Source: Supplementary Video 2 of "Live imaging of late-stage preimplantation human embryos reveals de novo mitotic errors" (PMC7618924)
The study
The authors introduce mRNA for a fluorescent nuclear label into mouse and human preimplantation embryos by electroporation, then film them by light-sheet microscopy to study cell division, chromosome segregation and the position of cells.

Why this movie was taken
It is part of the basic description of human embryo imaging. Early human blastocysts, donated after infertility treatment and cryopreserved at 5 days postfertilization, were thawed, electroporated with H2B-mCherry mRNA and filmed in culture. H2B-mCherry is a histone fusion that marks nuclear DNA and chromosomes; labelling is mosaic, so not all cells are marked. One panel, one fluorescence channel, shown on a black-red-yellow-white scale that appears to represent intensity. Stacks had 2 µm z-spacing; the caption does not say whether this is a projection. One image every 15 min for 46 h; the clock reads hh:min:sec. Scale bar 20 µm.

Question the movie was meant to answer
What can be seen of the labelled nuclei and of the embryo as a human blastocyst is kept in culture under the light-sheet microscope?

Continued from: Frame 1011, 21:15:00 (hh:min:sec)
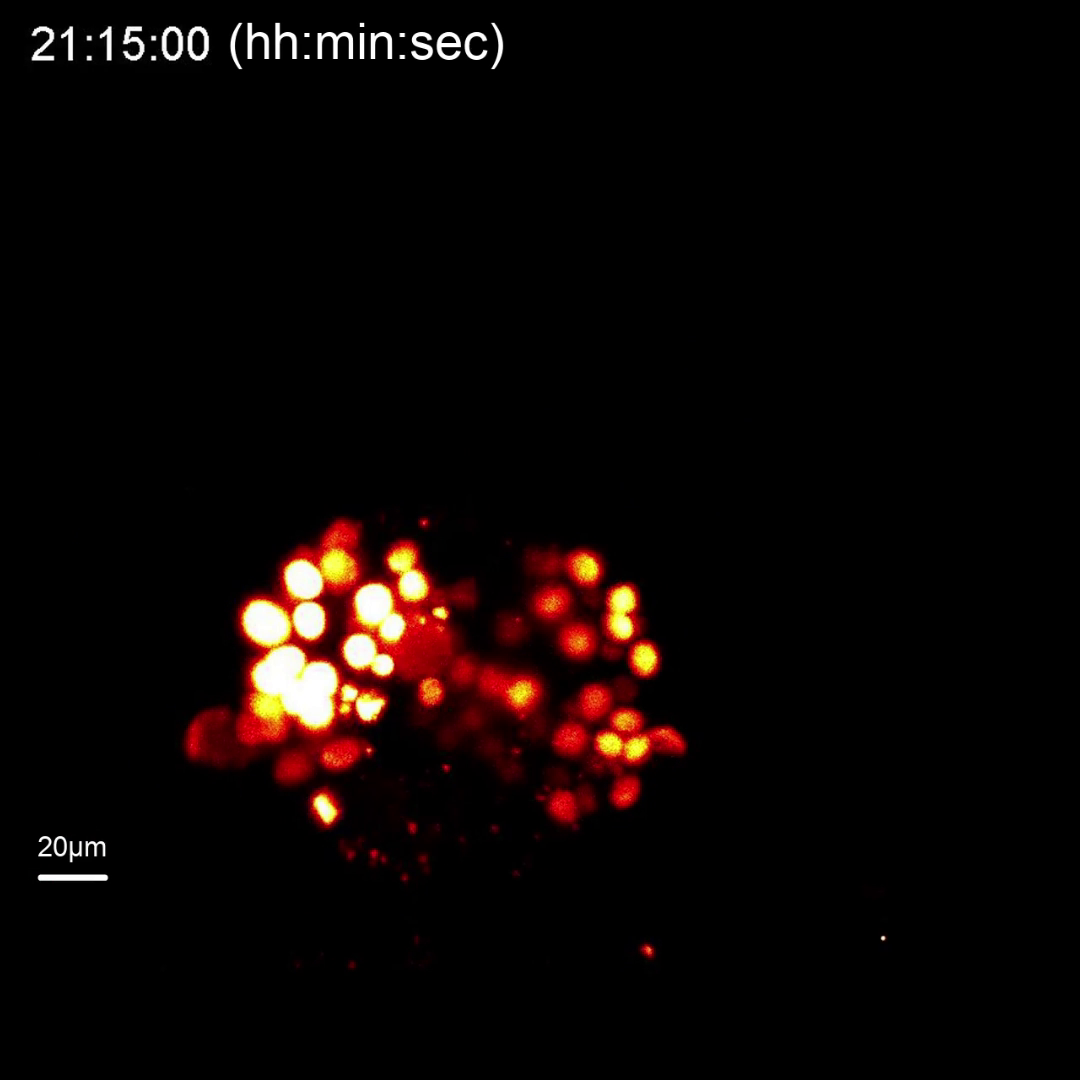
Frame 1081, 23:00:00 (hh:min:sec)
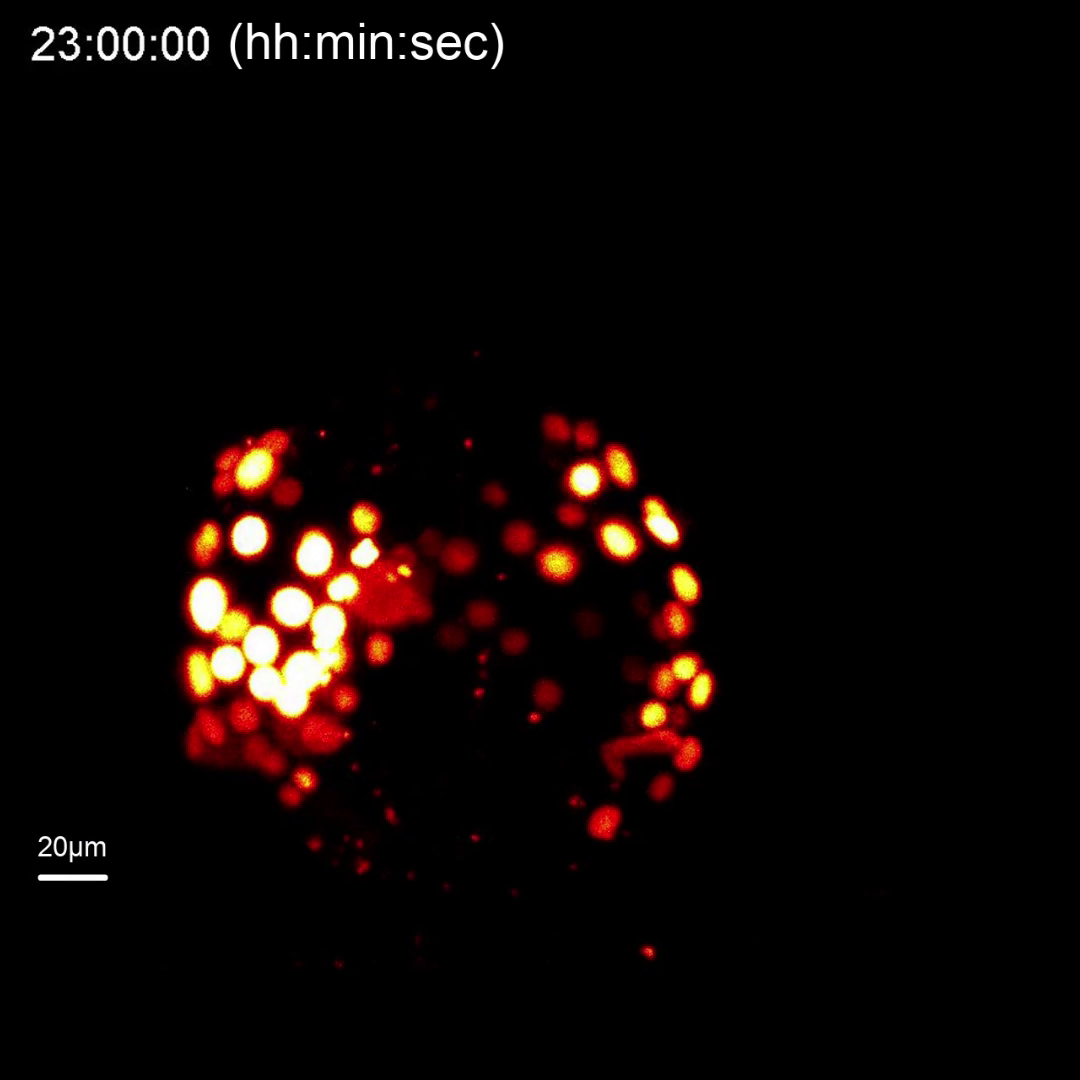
The blastocyst is refilling for the third time, so even its deepest collapse did not stop the trophectoderm from resealing and, probably, pumping again. The free wall's leading labelled nuclei move outward about 25–40 µm from 21:30 onward, while the opposite end barely moves, again suggesting that this end is held. By 23:00 nuclei and faint peripheral specks trace a roughly round outline about 150 µm across, still short of 204 µm. Clumped nuclei spread into arcs of ovals as their cells restretch. The specks may lie in wall whose own nuclei are unlabelled.

A smooth nucleus beside the central patch becomes compact, bright and lobed around 22:15 and stays so, which could be mitotic condensation, fragmentation or overlap; no sister sets separate. Near the held end, chromatin that forms a bright bar at 21:15 stays condensed and irregular until about 22:15, longer than in the earlier divisions. By 22:45 two touching, unequal nuclei lie there, but no separating sister sets are seen. Delayed division or exit from mitosis without segregation beside a neighbour would both fit.

The second diffuse body and bent body stay put as the wall returns, again favouring material outside the epithelium.

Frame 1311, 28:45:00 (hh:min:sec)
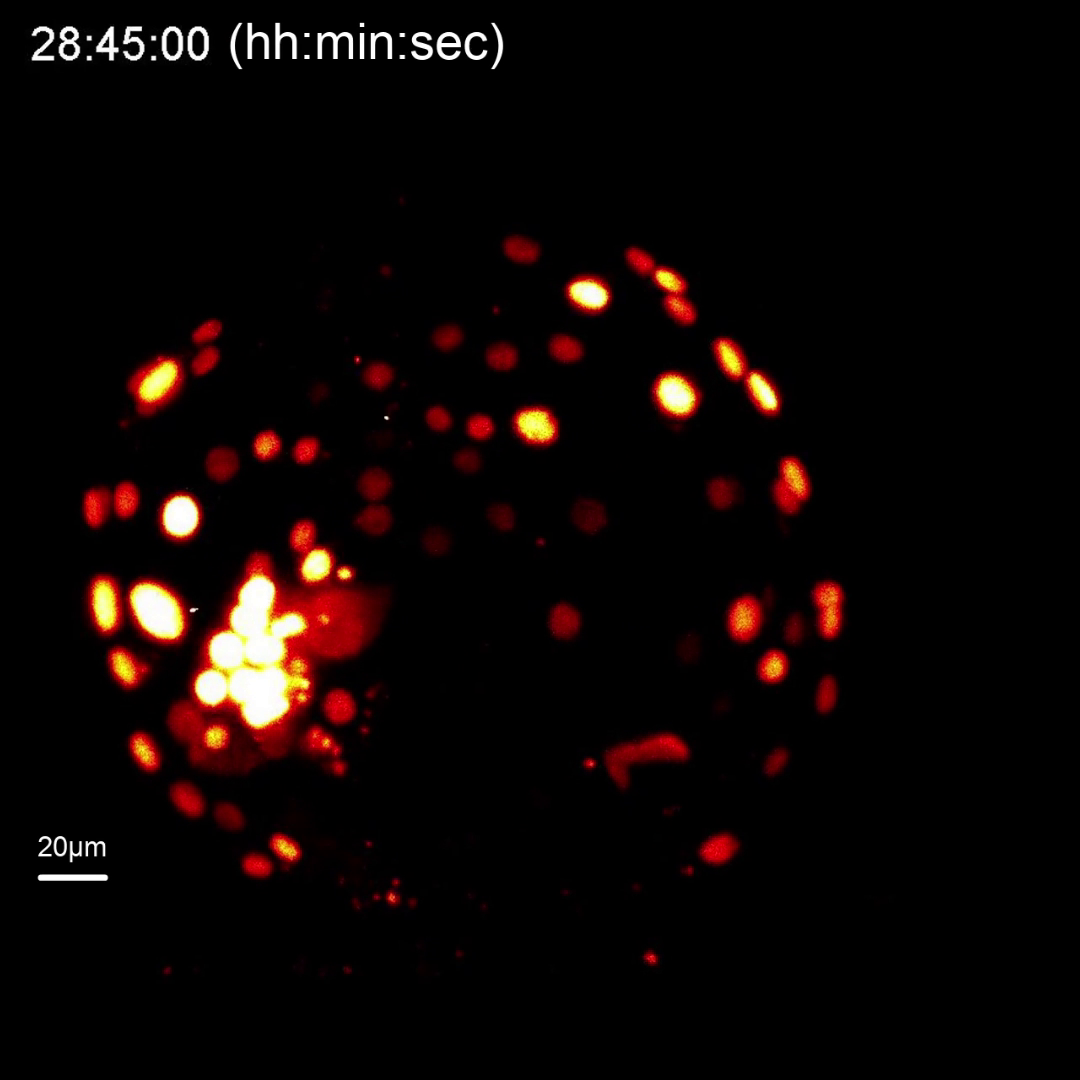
The blastocyst reaches its largest size yet, so the trophectoderm seal is intact again and pumping continues, with no collapse visible. Its labelled span grows steadily from about 152 to 216 µm, passing the old 204 µm peak and nearly tripling volume if spherical. The formerly stationary end now moves outward too, and no waist remains. This weakens my idea that the zona held that end and favours completed hatching. Wall nuclei flatten into widely spaced ovals, as expected in stretched epithelium.

About ten bright, round nuclei draw into a tight cluster beside the diffuse patch while wall nuclei spread. This cohesion makes inner cell mass identity more likely, though overlap in depth could exaggerate it. Small bodies persist along the cluster's cavity-facing edge, probably nuclear fragments from dying cells.

Three wall cells probably divide. At the outer rim, chromatin condenses at 24:45 and gives two nuclei lying end to end from 25:45. Two other cells show close pairs of compact bodies, about 7–8 µm apart, at 25:45 and 26:45, which become rounder, dimmer, separated nuclei. Inflation continues, again arguing that division need not break the seal.

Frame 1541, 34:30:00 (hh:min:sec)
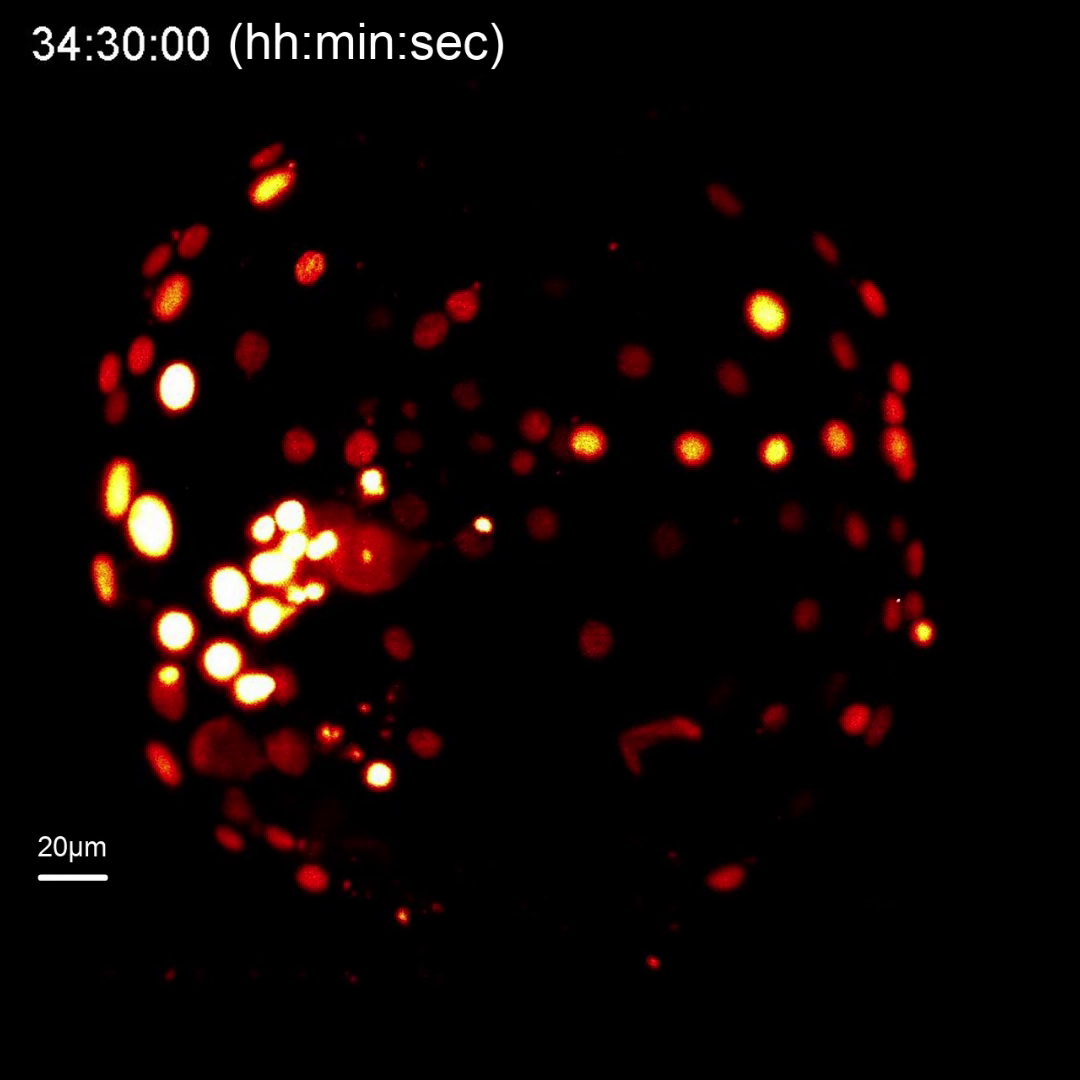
The blastocyst keeps inflating, and a burst of trophectoderm division helps cover the growing wall. Its labelled width rises gradually from about 216 to 240 µm (roughly a third more volume if spherical), with no collapse visible.

At least six wall cells divide. One nucleus is plate-like at 29:00 and a separated pair by 29:30. Between 30:15 and 31:15 three cells on the wall opposite the bright cluster condense and give new pairs, two of them about 6–7 µm apart at 30:45. A bright neighbour condenses by 32:15 and is a pair at 32:30, making a row of four daughters. On the other wall, a bright bar at 32:30–32:45 separates into sets about 13 µm apart by 33:00.

The cluster opens into a curved band of distinct, still-round nuclei, so overlap exaggerated its compactness; inner cell mass remains the likely identity. Some cells there are probably dying: one nucleus becomes small, bright and lobed by 32:30 without yielding sister nuclei. One compact body drifts away, perhaps a dead cell shed into the cavity. A second stays joined to the diffuse patch by a thin, beaded strand containing H2B, visible from about 30:15. Cytoplasmic strings between inner cell mass and mural trophectoderm are common in human blastocysts [PMC9366165], so this may be a cell process.

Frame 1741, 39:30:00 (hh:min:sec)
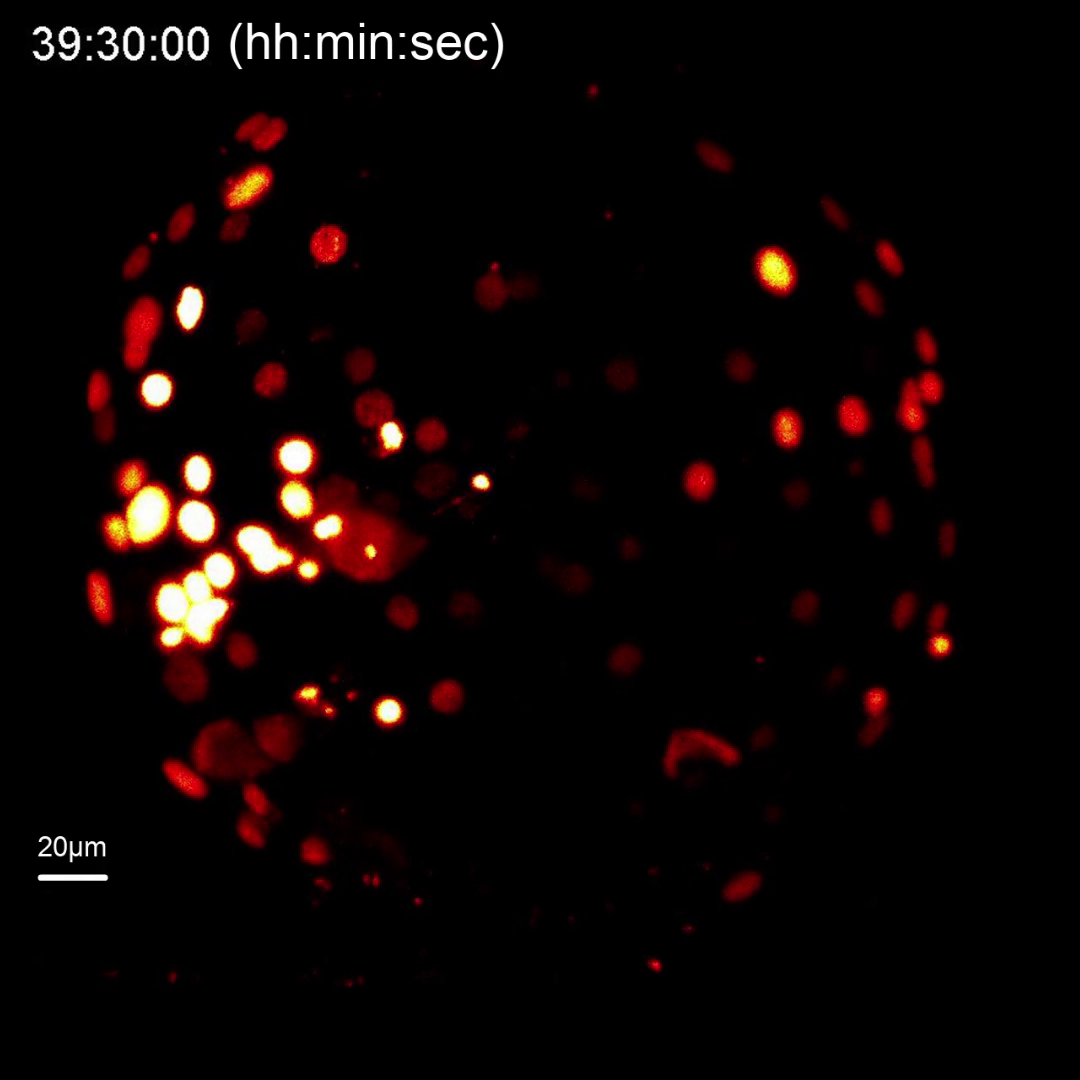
Trophectoderm cells keep dividing as growth slows: at least five wall cells divide while the blastocyst widens only from about 240 to 248 µm (roughly 10% in volume), with no collapse visible. A dim nucleus becomes mottled by 35:15; at 36:15 its chromatin forms two parallel bars about 11 µm apart, a clear late anaphase, and by 37:00 these are fainter daughters. A rim nucleus opposite the bright cluster gives a close pair at 36:15 that moves apart by 36:45. A bright nucleus condenses at 36:30 and is two by 37:00, about 25 µm apart later. Two dimmer cells form plates, at 36:45 and 38:45, and sister sets about 12–13 µm apart within 15–30 min. A possible sixth, beside a large bright rim nucleus, could be overlap.

The probable inner cell mass rearranges: its lower nuclei move into a tight group while its upper nuclei spread, so cells may be moving or the embryo slowly rolling. One compact, lobed nucleus still yields no daughters, favouring dying chromatin. The strand from the diffuse patch persists and lengthens as the wall spreads, consistent with a stretched cell process.

The bent body shifts about 11 µm, so it is not rigidly held by the chamber, as I had suggested; loose debris fits better.

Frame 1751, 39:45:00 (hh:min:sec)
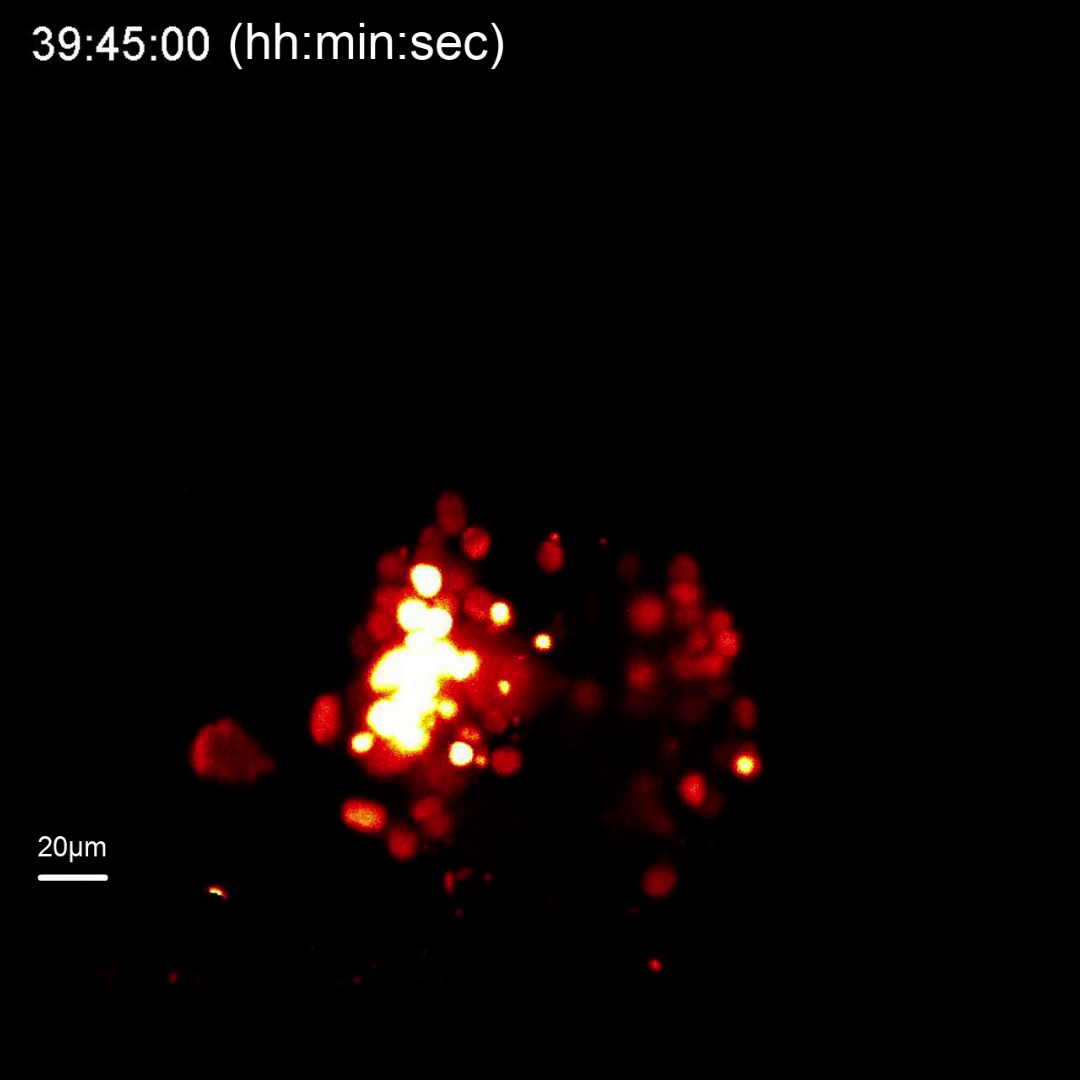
The blastocyst collapses a fourth time, its deepest yet, ending some 18 h of nearly uninterrupted inflation. Within 15 min the labelled mass shrinks from about 248 µm across to 129 by 116 µm, probably losing 85–90% of its volume. Only a sudden escape of cavity fluid through the trophectoderm, with recoil of the highly stretched wall, readily explains this speed. A dark space survives between the two nuclear groups, so drainage is incomplete. The upper wall falls about 110 µm while the lowest nuclei hardly move, suggesting that this side rests on or adheres to the chamber.

Flattened wall nuclei become rounder and crowded, and the probable inner cell mass merges into one saturated mass, probably by packing and overlap. Most distinguishable nuclei remain intact. Divisions came shortly before, but many earlier ones caused no collapse.

The central patch moves inward with its neighbouring compact bodies, so it belongs to the embryo. The second diffuse body is left about 25 µm outside, strengthening its exclusion. The bent body is no longer visible at its old site, so it was displaced or hidden.

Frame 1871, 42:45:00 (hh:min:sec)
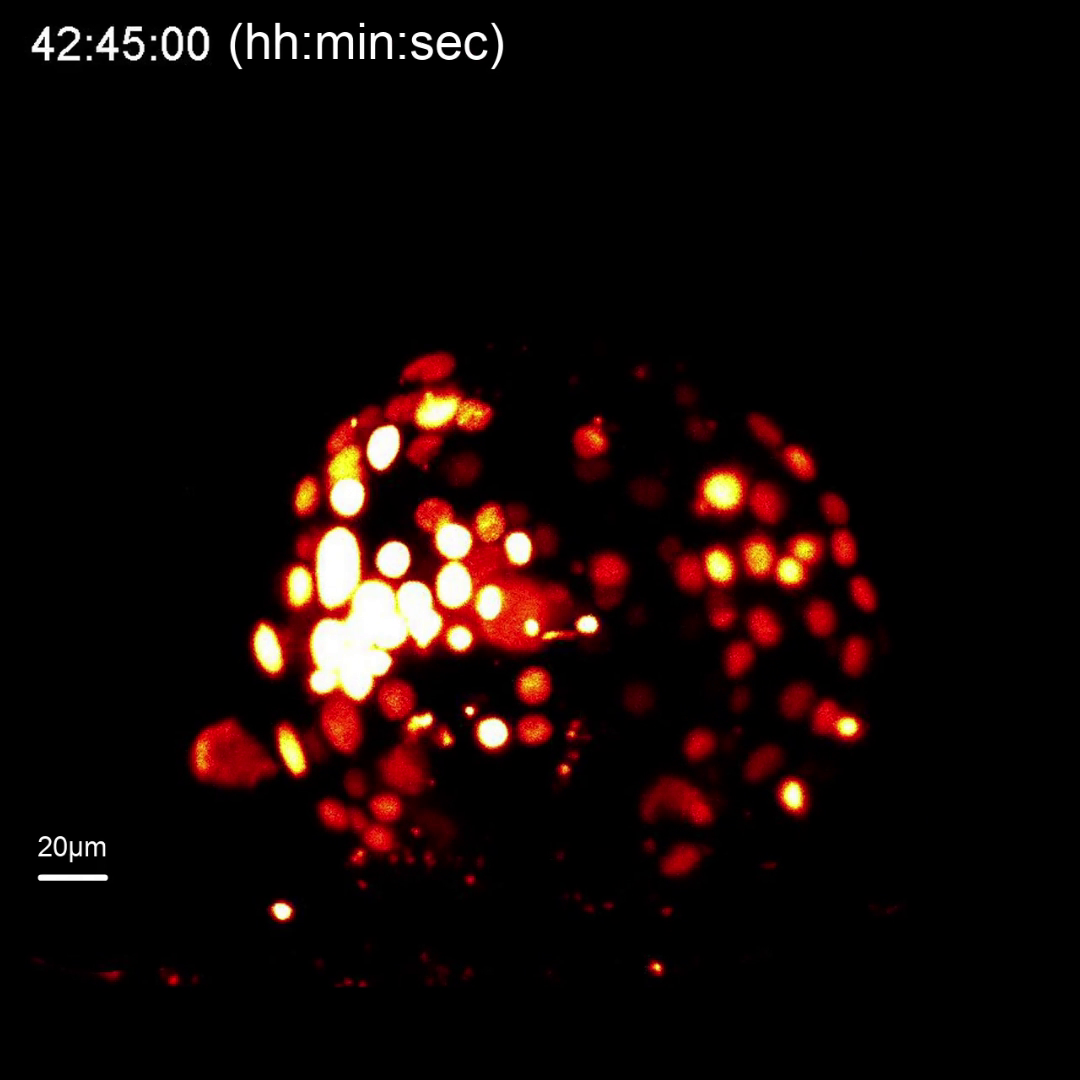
The blastocyst is refilling for the fourth time, so even its deepest collapse left a trophectoderm able to reseal and, probably, pump again. Its labelled span rises steadily from about 129 by 116 to 177 by 150 µm, roughly 2.4-fold in volume, yet is still far below the 248 µm peak. The upper and side walls move outward while the lowest nuclei hardly move, again suggesting that this side rests on something. Wall nuclei unpack into evenly spaced ovals, as expected if their cells are being restretched.

The probable inner cell mass loosens from one saturated mass into distinct round nuclei, so packing, not fusion or mass death, had merged them. The sudden brightening at 40:00 also affects the diffuse body left outside the embryo, so it reflects imaging rather than new reporter.

A bright, thin strand again joins the tip of the diffuse patch to a compact body, clearly from 42:00. It recalls the strand that linked the patch to such a body before the collapse, so a surviving or re-formed cell process fits better than an anaphase bridge, although trailing chromatin remains possible. I see no clear mitosis.

